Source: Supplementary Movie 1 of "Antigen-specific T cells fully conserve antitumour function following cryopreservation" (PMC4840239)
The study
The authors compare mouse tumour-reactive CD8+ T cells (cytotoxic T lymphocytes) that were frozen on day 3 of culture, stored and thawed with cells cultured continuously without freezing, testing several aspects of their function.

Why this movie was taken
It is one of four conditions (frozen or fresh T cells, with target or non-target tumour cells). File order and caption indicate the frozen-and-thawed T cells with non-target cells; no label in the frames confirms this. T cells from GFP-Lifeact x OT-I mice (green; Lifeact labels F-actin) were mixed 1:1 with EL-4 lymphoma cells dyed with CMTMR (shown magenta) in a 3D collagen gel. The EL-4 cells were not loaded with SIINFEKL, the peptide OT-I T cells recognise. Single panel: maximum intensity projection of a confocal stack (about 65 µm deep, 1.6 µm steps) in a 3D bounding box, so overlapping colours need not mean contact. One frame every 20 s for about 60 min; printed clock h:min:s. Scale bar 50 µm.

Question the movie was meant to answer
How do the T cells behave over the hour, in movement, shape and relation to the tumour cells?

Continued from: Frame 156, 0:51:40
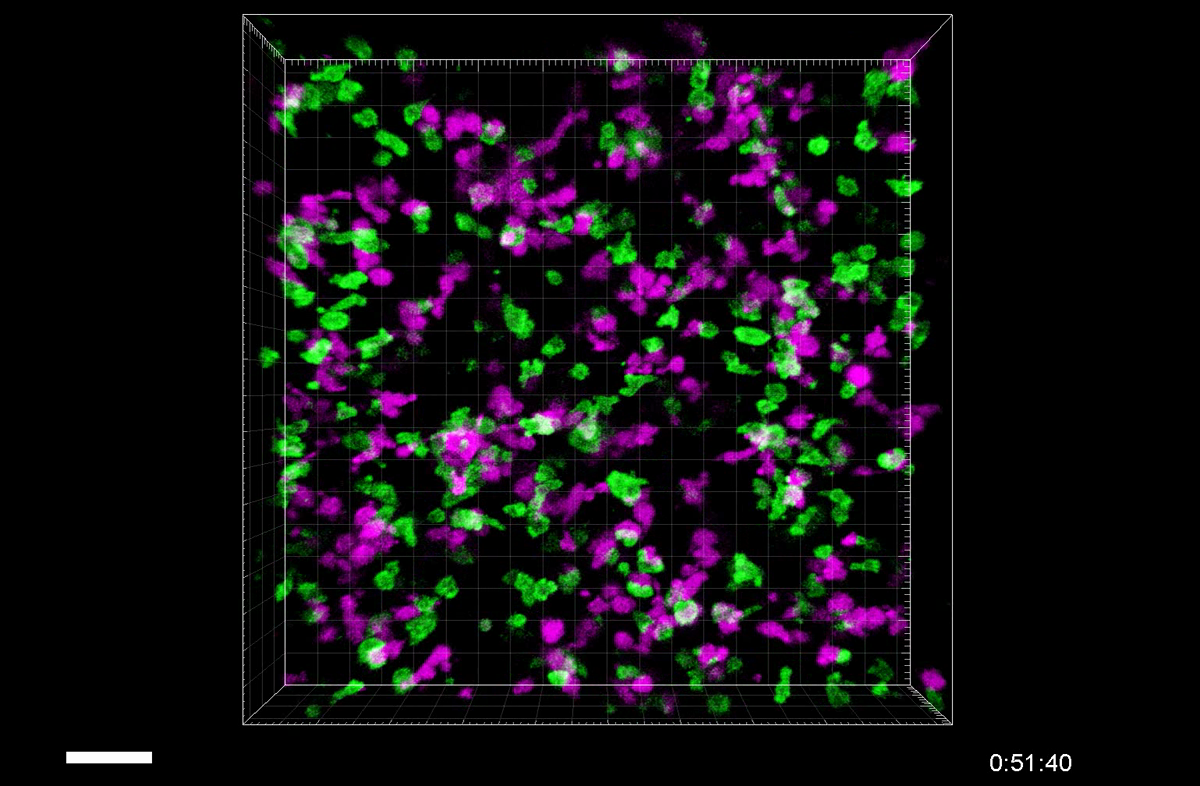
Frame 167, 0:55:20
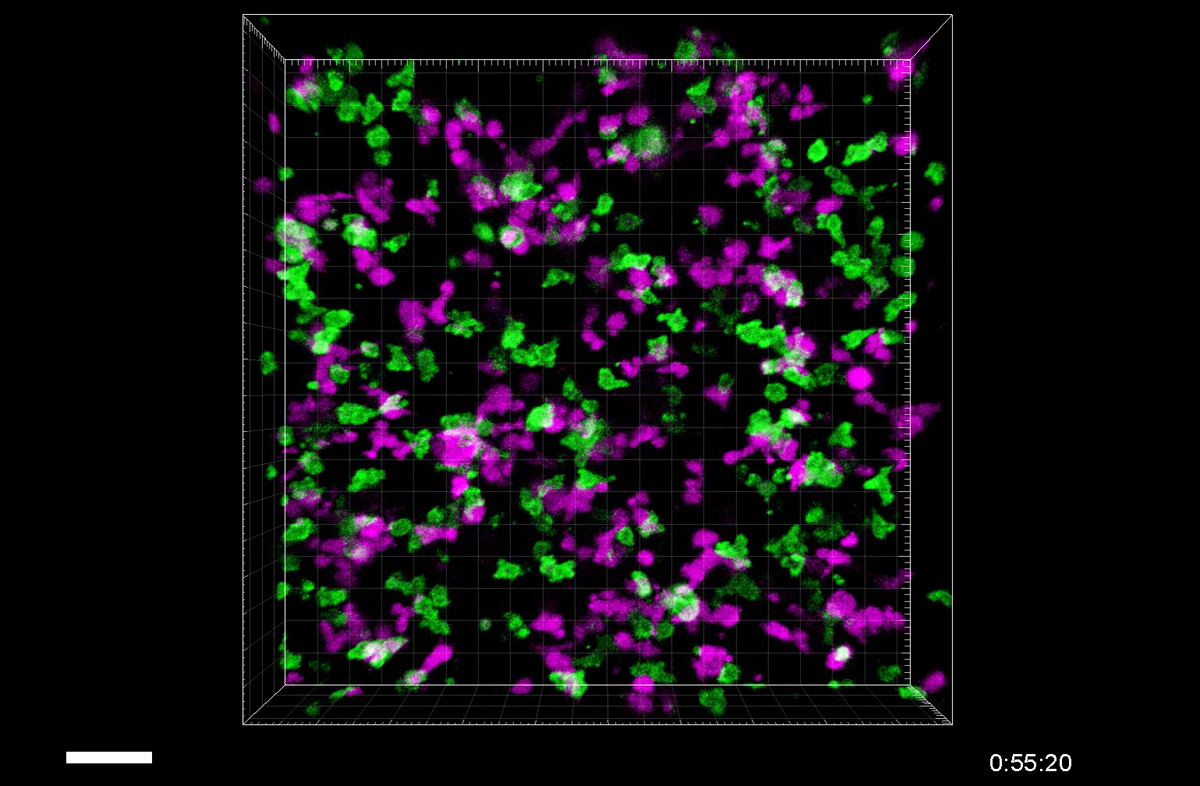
The T cells keep exchanging partners, bunching and then crawling on. Right of the central cluster, the compact, lobed T-cell profile, probably the recent pair, loosens by about 0:52:20. By 0:53:20 a narrow T cell is stretched over the neighbouring EL-4 strand, and it ends roughly 20 µm from the starting point. One dominant actin-rich front probably replaced competing protrusions, which again makes the bunch look temporary.

Beside the upper part of the EL-4 column nearer the right edge, T cells form a chain about 40 µm long by 0:53:20, then pack into lobed bodies against the EL-4 cells. Crawling in file into an obstruction would produce this without antigen, though adhesion could help.

The two ring-like pairings hold, in the lower EL-4 cluster and below the cluster above and left of centre: each T cell stays over its EL-4 cell for the whole interval. Both EL-4 cells keep their dye, but retained CMTMR does not exclude damage. Stable pairing and free crawling therefore coexist.

A large, diffuse, rounded Lifeact body, in place since about 0:26, persists over the upper EL-4 cluster; overlapping T cells or a swollen, unfit cell could explain it. A round T cell beside the column and the round EL-4 cell remain unchanged.

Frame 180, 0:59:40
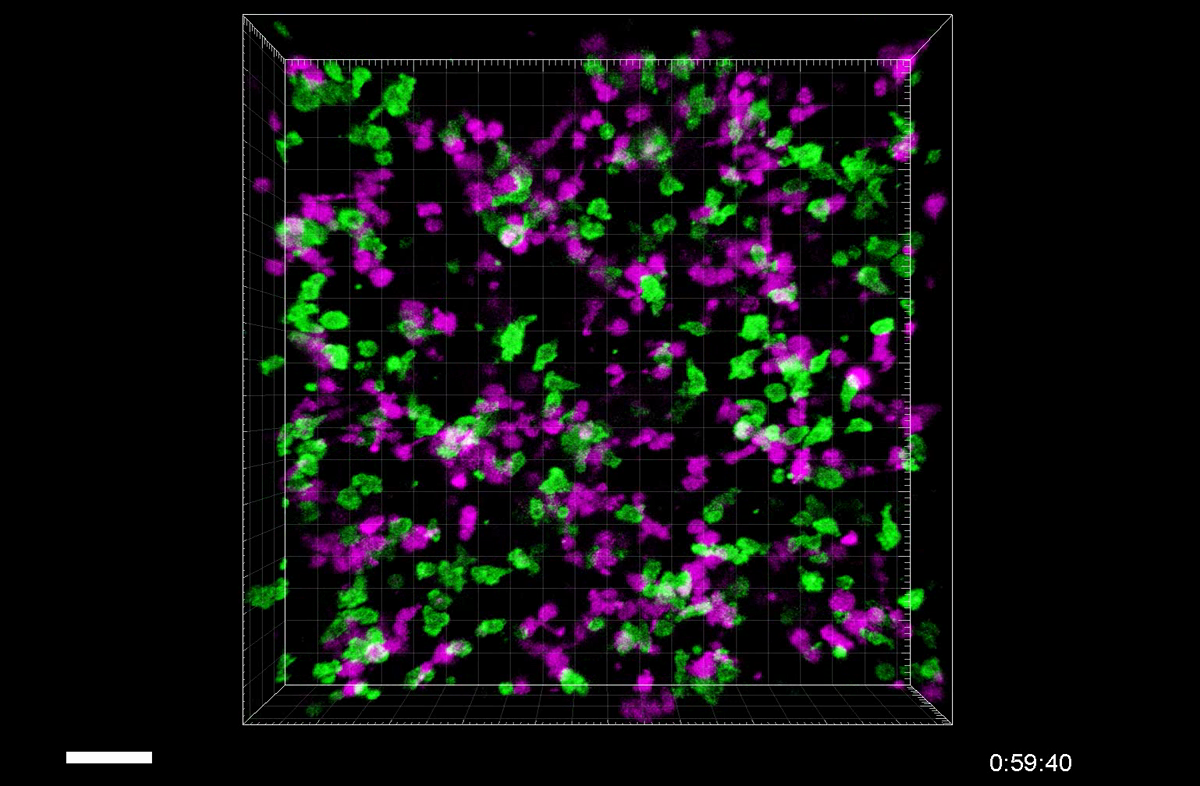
The T cells finish the hour still searching, with new encounters starting as others end. Near the right edge, a T cell below the round EL-4 cell elongates toward it by about 0:58:20, then overlaps its lower flank by 0:58:60. At 0:59:40 its body is on the EL-4 cell and a narrow rear trails behind, as in a polarised cell pushing an actin-rich front onto a surface. The EL-4 cell remains round and brightly dyed, but about a minute is too short to distinguish probing from recognition.

The ring-like pairing in the lower EL-4 cluster comes apart from about 0:55:60, after more than six minutes, as T cells rearrange over it. The one below the cluster above and left of centre is still intact at 0:59:40, after about 11 minutes with little change, so at least one T cell has ended in a stable stay. The crowd along the right-hand column opens into separate T cells. The round T cell beside it stays immobile.

Across the hour, motility did not decline: about a fifth of the T cells that can be followed moved more than 10 µm in three minutes, early and late alike, against 2–4% of EL-4 cells. Mixed brief and longer stays with no clear lysis fit largely antigen-independent search; this movie alone cannot show that freezing had no effect.

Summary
Activated CD8+ T cells search for antigen by crawling: actin polymerisation pushes the front, myosin retracts the rear, and receptor recognition normally stops the cell. Here EL-4 cells carry no SIINFEKL, so OT-I T cells should probe and leave. Lifeact showed irregular T cells among EL-4 cells at 0:00:00 and crawling by 0:03:20, which did not slow over the hour; many alternated stretching, pausing and moving on. One stayed only minutes at an EL-4 group (about 0:09:40–0:12:20); others slid past a persistently round EL-4 cell (0:19:60–0:22:40, 0:36:40–0:37:60). T cells crowded at the central cluster around 0:21:40, left partly as a chain from 0:28:40, piled up by 0:32:60 and separated by 0:35:60. One then crawled about 20 µm at 6–7 µm per minute (to 0:42:20). Some stays were long: one T cell apparently worked two neighbouring EL-4 cells from 0:17:40 to 0:35:60, and another ringed an EL-4 cell from about 0:48:40 to the end. One EL-4 signal faded inside a T-cell group (0:42:60–0:45:40), but no clear lysis was seen.

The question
Most followed T cells kept crawling and changing shape, passing EL-4 cells without widespread arrest. About a fifth of those that could be followed moved more than 10 µm in three minutes, throughout. The paper's companion movies give the scale: over about five minutes the T-cell pattern changed almost as much here (correlation 0.36) as with fresh T cells and non-target cells (0.38), but far less with peptide-loaded targets (0.80 thawed, 0.67 fresh). T-cell/EL-4 overlap also turned over similarly in the two non-target movies and lasted longer with targets. This supports the inferred condition and suggests that thawed T cells keep basal motility and still stop for antigen, but it is one movie per condition, and cell densities differ. The relation to tumour cells is answered only partly: depth projection hides true contact, and there is no calcium or death reporter. Retained CMTMR does not exclude killing, because the dyed area did not fall in the target movies either.

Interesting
First, a few T cells stayed at non-target EL-4 cells for 10 minutes or more, two with ring-like Lifeact (from about 0:49). I am sure of the stays, not that they are synapses. Calcium imaging with 3D contact analysis would test it.

Second, T cells repeatedly formed chains (0:13:00, 0:30:60, 0:53:20) that later bunched or split. They may share gaps in the collagen, or follow one another by adhesion or chemokine. I am fairly sure of the chains but unsure of the cause. Collagen reflection imaging with 3D tracking, and chemokine-receptor or LFA-1 blockade, would separate these.

Third, some round or oval T cells barely moved while neighbours crawled: one oval at the left from about 0:06 to the end, one round cell right of centre until about 0:35, and one beside the right-hand column from about 0:28. They could be thaw-damaged, unpolarised or trapped. Similar cells in the fresh movie argue against blaming freezing alone; viability dyes would test it.

Fourth, the EL-4 population rearranged slowly: the central strands at 0:00:00 had become clumped by 0:59:40, although little moved within any three minutes. EL-4 crawling, adhesion or pushing by T cells could explain this. I am moderately sure; imaging EL-4 cells alone with a nuclear label would test it.

